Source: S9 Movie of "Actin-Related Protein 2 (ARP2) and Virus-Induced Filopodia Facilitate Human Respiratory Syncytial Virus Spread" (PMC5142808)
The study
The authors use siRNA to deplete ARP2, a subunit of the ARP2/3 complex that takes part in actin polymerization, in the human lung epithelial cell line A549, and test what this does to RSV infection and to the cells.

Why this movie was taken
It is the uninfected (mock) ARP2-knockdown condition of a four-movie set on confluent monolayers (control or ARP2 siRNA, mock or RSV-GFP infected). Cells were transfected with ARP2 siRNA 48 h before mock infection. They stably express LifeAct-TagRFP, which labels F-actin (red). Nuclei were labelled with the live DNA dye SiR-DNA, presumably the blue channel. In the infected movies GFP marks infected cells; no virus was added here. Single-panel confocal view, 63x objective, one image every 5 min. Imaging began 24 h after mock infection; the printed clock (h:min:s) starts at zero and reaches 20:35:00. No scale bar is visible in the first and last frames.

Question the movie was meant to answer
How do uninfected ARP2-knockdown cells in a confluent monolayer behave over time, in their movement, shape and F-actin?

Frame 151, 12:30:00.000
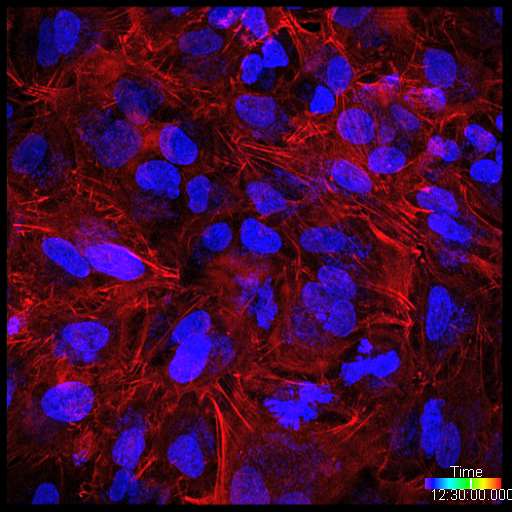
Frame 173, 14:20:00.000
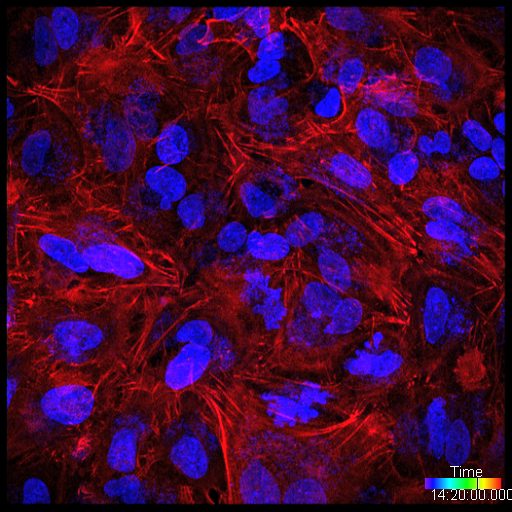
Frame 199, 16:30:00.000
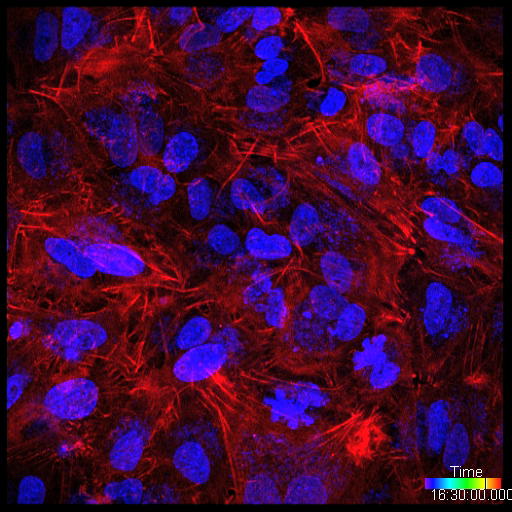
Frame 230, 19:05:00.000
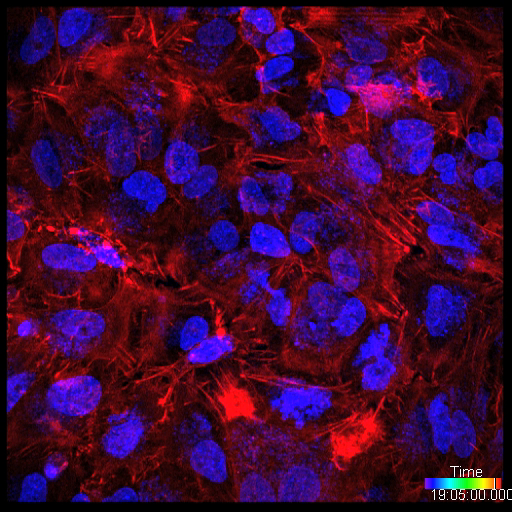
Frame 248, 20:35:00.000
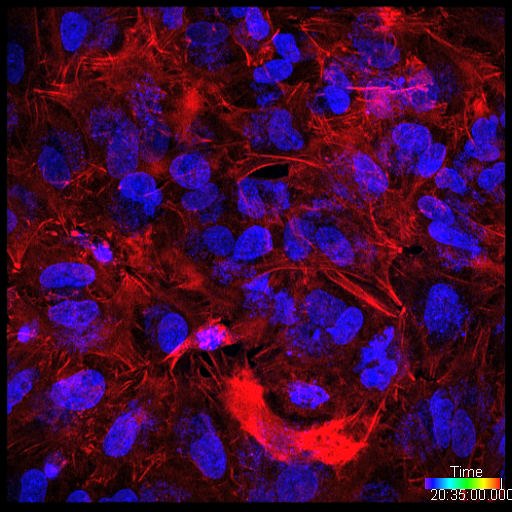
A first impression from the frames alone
Long-lived F-actin rosette that pulses strongly between successive 5 min images. Seen: a dense LifeAct rosette forms where cables converge. It swings between dense and diffuse for about six hours (diffuse at 16:25, dense at 16:30) while most of the field stays steady. Notes report that equivalent flicker was not found in the control movie. Known: ARP2/3 normally supports ruffles and branched bursts, and myosin can drive pulsed contraction. Inference: either residual or returning ARP2/3 (imaging runs from about 72 to 93 h after transfection) makes local ruffles, or linear actin with myosin contracts in pulses when branched networks are scarce. The late onset makes fading knockdown worth testing.

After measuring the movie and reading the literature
Actin patches flicker with or without ARP2 knockdown
A patch of actin at the corner of one large ARP2-depleted lung cell brightens and fades irregularly between five-minute images for about seven hours; similar patches occur in 3 of 3 ARP2-knockdown movies, 0 of 2 uninfected control movies and 1 of 1 infected control movie, so knockdown is not required and its effect is untested.

ARP2/3 builds branched actin, so a cell depleted of ARP2 should be poor at ruffling. The first reader saw a dense actin patch in such a cell swing between bright and faint. That observation holds. In one large cell, LifeAct at the right corner rises from 62 to 165 grey levels, and 15 of 60 five-minute steps change by more than a quarter, against 0 of 55 beforehand. The left corner joins near frame 225, out of step with the right. Field focus does not follow the pulses and adjacent cables stay steady. There is no regular period, and five minutes is too coarse to find one.

The link to knockdown does not hold as stated. Similar patches occur in 3 of 3 siARP2 movies and in 0 of 2 mock control movies, which looked specific. But in the infected siControl movie all 5 detected sites, in two cells, are patches or rings that come and go, and one of these cells, barely green at the time, makes them at both ends over frames 2-49. Infection or a dying neighbour may contribute there, so it is an imperfect control, but the behaviour clearly does not need ARP2 siRNA. With one field per condition and unblinded viewing, whether knockdown changes patch number or persistence is undecided. My simpler event counts did not separate the treatments at all.

Fading knockdown is unlikely as the general cause: ARP2 stays low to 120 hours, and flicker rises over time in this movie but falls in S11. One poorly transfected cell cannot be excluded. Myosin contraction also remains open. The surrounding ring loses signal equal to roughly 16-26% of the patch's gain, so some gathering is possible, although clipping and only 13 unclipped triplets weaken that test. No ARP2, formin, myosin or z data exist here, so every mechanism is inference.

The best reading is recurrent local actin assembly of the cortical-wave or ruffle kind. The source passages I read do not mention it; Figs 1, 7, 9 and S4 Fig do not show it, and the fixed images could not show flicker. The nearest opened paper reports that partial ARP2/3 inhibition enhances formin waves in mast cells and strong inhibition abolishes actin waves. What remains new is small: hours-long corner patches in A549 cells, with no demonstrated ARP2 effect. Useful tests are several mock control fields scored blind, ARP2 staining of the same cell, fast z-stacks, and formin or myosin inhibition.

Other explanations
(1) Fading knockdown causing late onset (about 5%): against, ARP2 protein and mRNA stay low to 120 h after transfection in the population; S9 has a site from frame 22 and S11 is highest early. For: S9 alone does rise over time, 0.84 to 5.68 blip px per 1000, and a single poorly transfected cell is not excluded. (2) ARP2 loss increases or fixes such patches (about 15%): for, 3 of 3 siARP2 movies against 0 of 2 siControl mock movies; against, siControl S10; S10 is infected, so it is not a clean control either. Untestable here without more mock control fields. (3) Pulsed myosin contraction (about 20%): for, patches sit where cables converge and the ring loses a little signal; against, adjacent cables barely change. No myosin reporter. (4) Focus artefact (about 5%): field sharpness and adjacent cables are steady; a local fold passing through the plane would itself be a ruffle and cannot be separated without z. (5) Dying neighbour as trigger (about 15%): for, fragmenting cells or gaps lie near the S9 corners and beside the S10 cell from about frame 30, and S9 sites 2 and 4 adjoin fragments; against, S10 patches precede that fragmentation and S8 has gaps and retracting cells without patches. (6) Reporter overload or light stress (about 5%): same clonal reporter line throughout, so not alone sufficient; per-cell sensitivity not tested.

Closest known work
Nearest opened: PMC11378572 (passages): cortical actin waves in mast cells; intermediate CK-666 enhances FMNL1/mDia3 waves and actin polymerization, while 250 uM abolishes LifeAct waves. Same: recurrent cortical actin under ARP2/3 impairment. Differs: mast cells, acute drug, TIRF, periods of tens of seconds; here siRNA, epithelial, irregular at 5 min, wave identity unproven. Left as new: only that corner patches recur for hours in A549 cells in movies with ARP2 siRNA; no ARP2 effect. PMC7882613 (opened by passages): Arp3 deletion raises FMNL2/3 and filopodia and abolishes lamellipodia and ruffling; no pulsing patch in passages read. Abstract openings only: PMC4370635, ventral F-actin rosettes and waves in breast cancer cells with ARF6 hyperactivation; PMC3206032, Arp2/3-mediated ventral actin waves in mammalian lines; PMC5140269, calcium/INF2 actin reset, ER-centred rather than local; PMC13646499, RhoA contraction pulses in adherent cells.

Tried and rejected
A plain count of bright events failed: it gave more events in S8 (4440) than in S9 (2584), and a partner filter left the movies alike. A first strict version returned nothing. The binned version (rise >0.3, return to baseline, no gap) gave 9 sites in S9, 15 in S11, 5 in S4, 0 in S8, 5 in S10 and 2 in S3, and recovered the known patch. I viewed all 36 sites at their events, not blinded: clear patches in about 6 of 9 S9, 10 of 15 S11, 4 of 5 S4, 5 of 5 S10 and 0 of 2 S3; the rest were faint, edges or beside dying cells. This corrects my earlier reading of a check, which sampled later frames and took two S10 sites for moving or dying cells only. Overall blip density also fails to separate treatments: S10 3.52 per 1000 exceeds S9 1.95 and S11 1.92, partly from motion. The wander test did not separate patches from S8 fibres, so I do not claim fixed siting differs. S9 rises over time, S11 falls, S4 is high throughout, S10 falls. No period could be extracted.

